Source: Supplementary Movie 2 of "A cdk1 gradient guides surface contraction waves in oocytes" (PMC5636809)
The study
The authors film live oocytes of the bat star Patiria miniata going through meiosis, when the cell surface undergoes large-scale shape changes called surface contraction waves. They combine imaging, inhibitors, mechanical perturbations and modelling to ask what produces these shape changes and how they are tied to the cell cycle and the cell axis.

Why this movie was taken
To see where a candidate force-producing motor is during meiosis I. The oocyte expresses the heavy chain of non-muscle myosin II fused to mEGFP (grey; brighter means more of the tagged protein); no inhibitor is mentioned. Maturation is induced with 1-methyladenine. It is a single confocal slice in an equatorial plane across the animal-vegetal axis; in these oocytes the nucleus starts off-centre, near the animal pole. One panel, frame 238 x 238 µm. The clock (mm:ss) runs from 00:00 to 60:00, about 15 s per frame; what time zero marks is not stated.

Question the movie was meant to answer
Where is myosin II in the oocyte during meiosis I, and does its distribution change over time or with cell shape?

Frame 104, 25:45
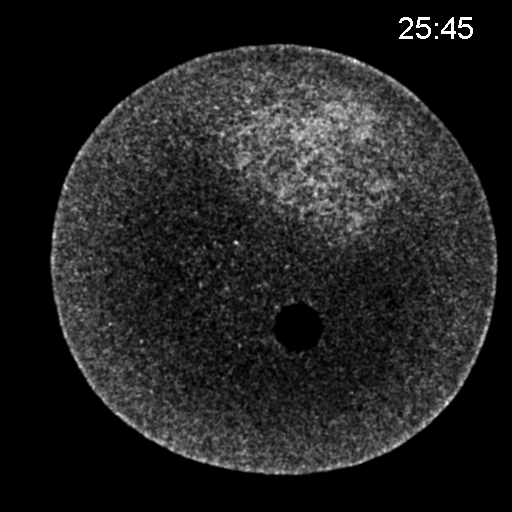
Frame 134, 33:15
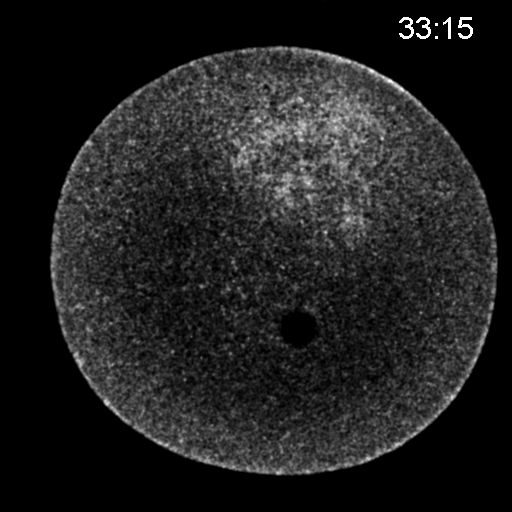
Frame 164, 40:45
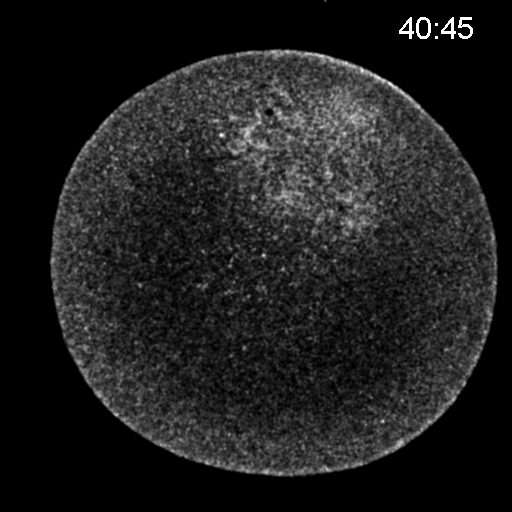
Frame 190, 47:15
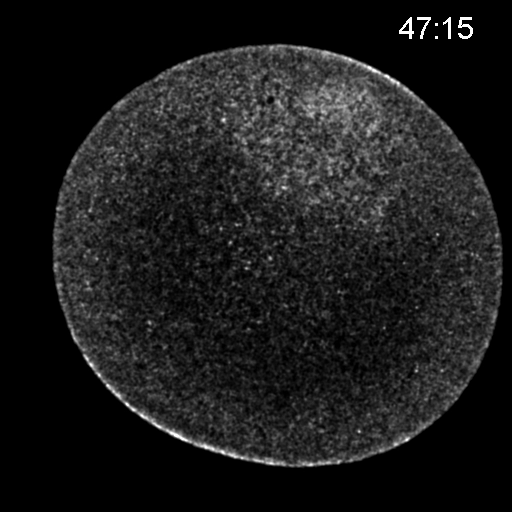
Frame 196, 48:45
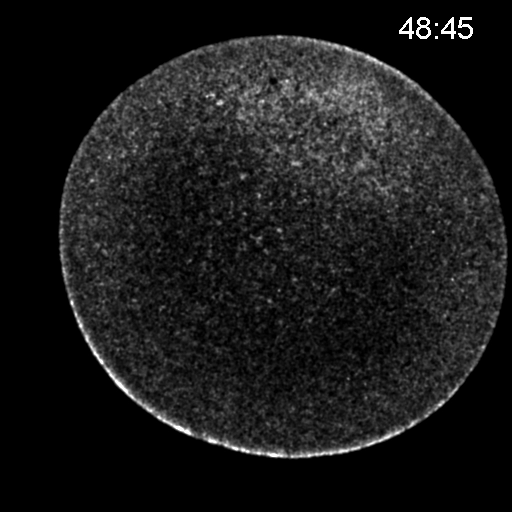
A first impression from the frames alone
A smooth myosin-rich lobe later occupies roughly the place of the earlier myosin-poor pocket. Seen: the pocket at 10:15-15:15 fills in. From about 20:30, and at 22:15, 27:15, 37:30 and 44:30, a relatively bright lobe very roughly 20 µm wide with finer texture lies in nearly the same place, while the rest of the nucleoplasm turns coarse and lobed. It stays under the cortical arc. The notes treat the patch as uniformly mixing and do not single out this lobe. Inference: the site may change from a place that gathers organelles to one that keeps them out, as if an early aster is replaced by a spindle zone in which soluble myosin has more accessible volume. If so, the lobe would be an indirect spindle marker and would support the suggested spindle-arc link. It could also be a remnant of unmixed nucleoplasm.

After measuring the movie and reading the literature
Smooth myosin-rich patch replaces a dark nuclear pocket
In one starfish egg, after its nucleus broke down, a round spot that first kept myosin out filled in and became a smooth, bright patch that lasted about half an hour, probably because it is free of granules and mixes slowly, though this was not tested.

In Movie 2 the nucleus of a starfish oocyte breaks down and tagged myosin floods the nuclear space. A round dark pocket then appears at its edge and moves inward. The first reader saw that a smooth bright lobe later sits in nearly the same place, and in this one oocyte that is right. The pocket measures 15 µm. The site brightens from 81 to 135 grey levels between frames 57 and 105 while the nuclear centre fades. By frames 171-190 the lobe is 1.7 times its surroundings. At frames 81-104 none of 109-147 equally bright discs was as smooth as the disc in the old pocket outline. Later the lobe is larger than the pocket: only 36% of it lies inside the outline.

The limits come next. The same-place sequence was not repeated in the one other oocyte that could test it: in Movie 3 the pocket drifts to the cortex and the bright spot lies about 20 µm away. No movie carries granule, nucleolar or microtubule labels together with myosin, so cause is untested.

Is the lobe a marker of the spindle? Probably not. It lies 24-28 µm beneath the cortex; the labelled spindle in Movie 1 is centred 8-10 µm deep, and Movie 2 is dim at that depth. This compares two different oocytes. The inner aster could still help to shape the zone.

A bright spot at the animal end of the former nucleus does recur in 2 of 2 oocytes expressing a different protein, rGBD, one with Rho-kinase inhibited. That makes myosin-specific binding less likely and fits the reader's idea of accessible volume. But these spots were picked as maxima, their smoothness was not measured, and in Movie 3 the spot is lost as the maximum from frame 121. Nor did the lobe's fine pattern persist longer than its surroundings.

What was the pocket? In Movie 3 a similar hole first appears wholly surrounded by nuclear fluorescence, more like a nuclear body than an aster gathering granules. A disassembling nucleolus is marked in this region in related work. That identity is inference, and one plane cannot exclude a change of depth.

The source paper's main figures and text, as read, neither describe nor plot pocket or lobe. Enrichment of soluble protein in former nuclear space by organelle exclusion is known in C. elegans. What remains new is a local switch from excluding to enriching, in one oocyte: a modest new case of a known kind.

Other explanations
1. Spindle zone keeping granules out (first reader), about 15%. For: lobe angle 24-25 degrees, early cortical arc peak 25-30 degrees. Against: lobe 24-28 µm deep; spindle in Movie 1 centred 8-10 µm deep, up to 17 µm long, cortical in Fig. 1b; PMC6080919 models centrosomes 3 µm from the cortex. Movie 2 is dim at 8-11 µm (72-76 against 127-131 at 22-28 µm). Only one oocyte with a labelled spindle was measured and none is labelled in Movie 2, so an unusually deep spindle or an effect of its inner aster (microtubules reach 30-40 µm) is not excluded.
2. Early aster gathering granules makes the pocket, about 20%. For: pocket as dim as cytoplasm; the animal-side position. Against: sharp round outline, first seen at the lateral nuclear edge and moving inward, enclosed in nuclear signal in Movie 3.
3. Cytoplasmic ingress or vacuole, about 20%. The dark spot at frames 55-60 would fit a small vacuole, and the Movie 3 hole later opens towards the cortex.
4. Remnant of bright nucleoplasm that stayed put: against it, this site was dim and then rose. A piece of the bright core drifting in remains possible; a neighbouring bright strip is seen in the tangential kymograph. About 15% as the main source.
5. Myosin binding to a structure there: about 5-10%; rGBD shows a bright spot too.
6. Pocket and lobe at different depths: cannot be excluded; the outline match in frames 81-104 makes it less likely.
Percentages for pocket and for lobe are separate and overlap.

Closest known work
Nearest: PMC11222656 (opened). In C. elegans oocytes soluble tubulin and tetrameric GFP concentrate in the nuclear/spindle volume after breakdown, explained by exclusion of yolk and mitochondria; tubulin enrichment persists in nocodazole. Same: soluble protein enriched in former nuclear space. Differs: whole ER-enclosed spindle volume, no excluding pocket that turns into an enriched spot. What is left as new: that local reversal, seen in one starfish oocyte.
PMC5788506 (opened): starfish nuclear F-actin network anchored at the animal cortex, disassembling nucleolus marked, no evidence of myosin-driven contraction. It suggests an identity for the pocket; the passages read do not report the lobe.
PMC6080919 (opened): starfish asters at the animal pole with 30-40 µm reach; no lobe in the passages read.
PMC7028370 (opened): envelope rupture in starfish; few passages returned, nothing on the lobe in them.
PMC10284390 (abstract only): yolk fusion and asters move cortical granules in zebrafish oocytes.

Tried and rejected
Brightness as cause of smoothness: rejected for frames 81-104 by equal-brightness discs; the all-times comparison is weaker. Bleaching, saturation and drift as cause: rejected. Lobe as the brightest remnant throughout: rejected, it was dim first. Lobe-arc link: neither rGBD movie has a bright rim arc at the lobe's angle before the wave, and the rim is at its lowest near it; suggestive only, since rGBD is another reporter and the pole rim in Movie 4 is poorly imaged, which also makes its depths uncertain. Maxima in Movie 3 before frame 81 and Movie 4 before about frame 121 may still be the shrinking nuclear core, so they are not counted as lobe. Pattern persistence: no difference, a negative result. Movie 5 cannot test volume exclusion because cyclin B binds the spindle region. Not runnable: the refuting tests named by the first reader (microtubule removal, co-imaging, z-stacks).

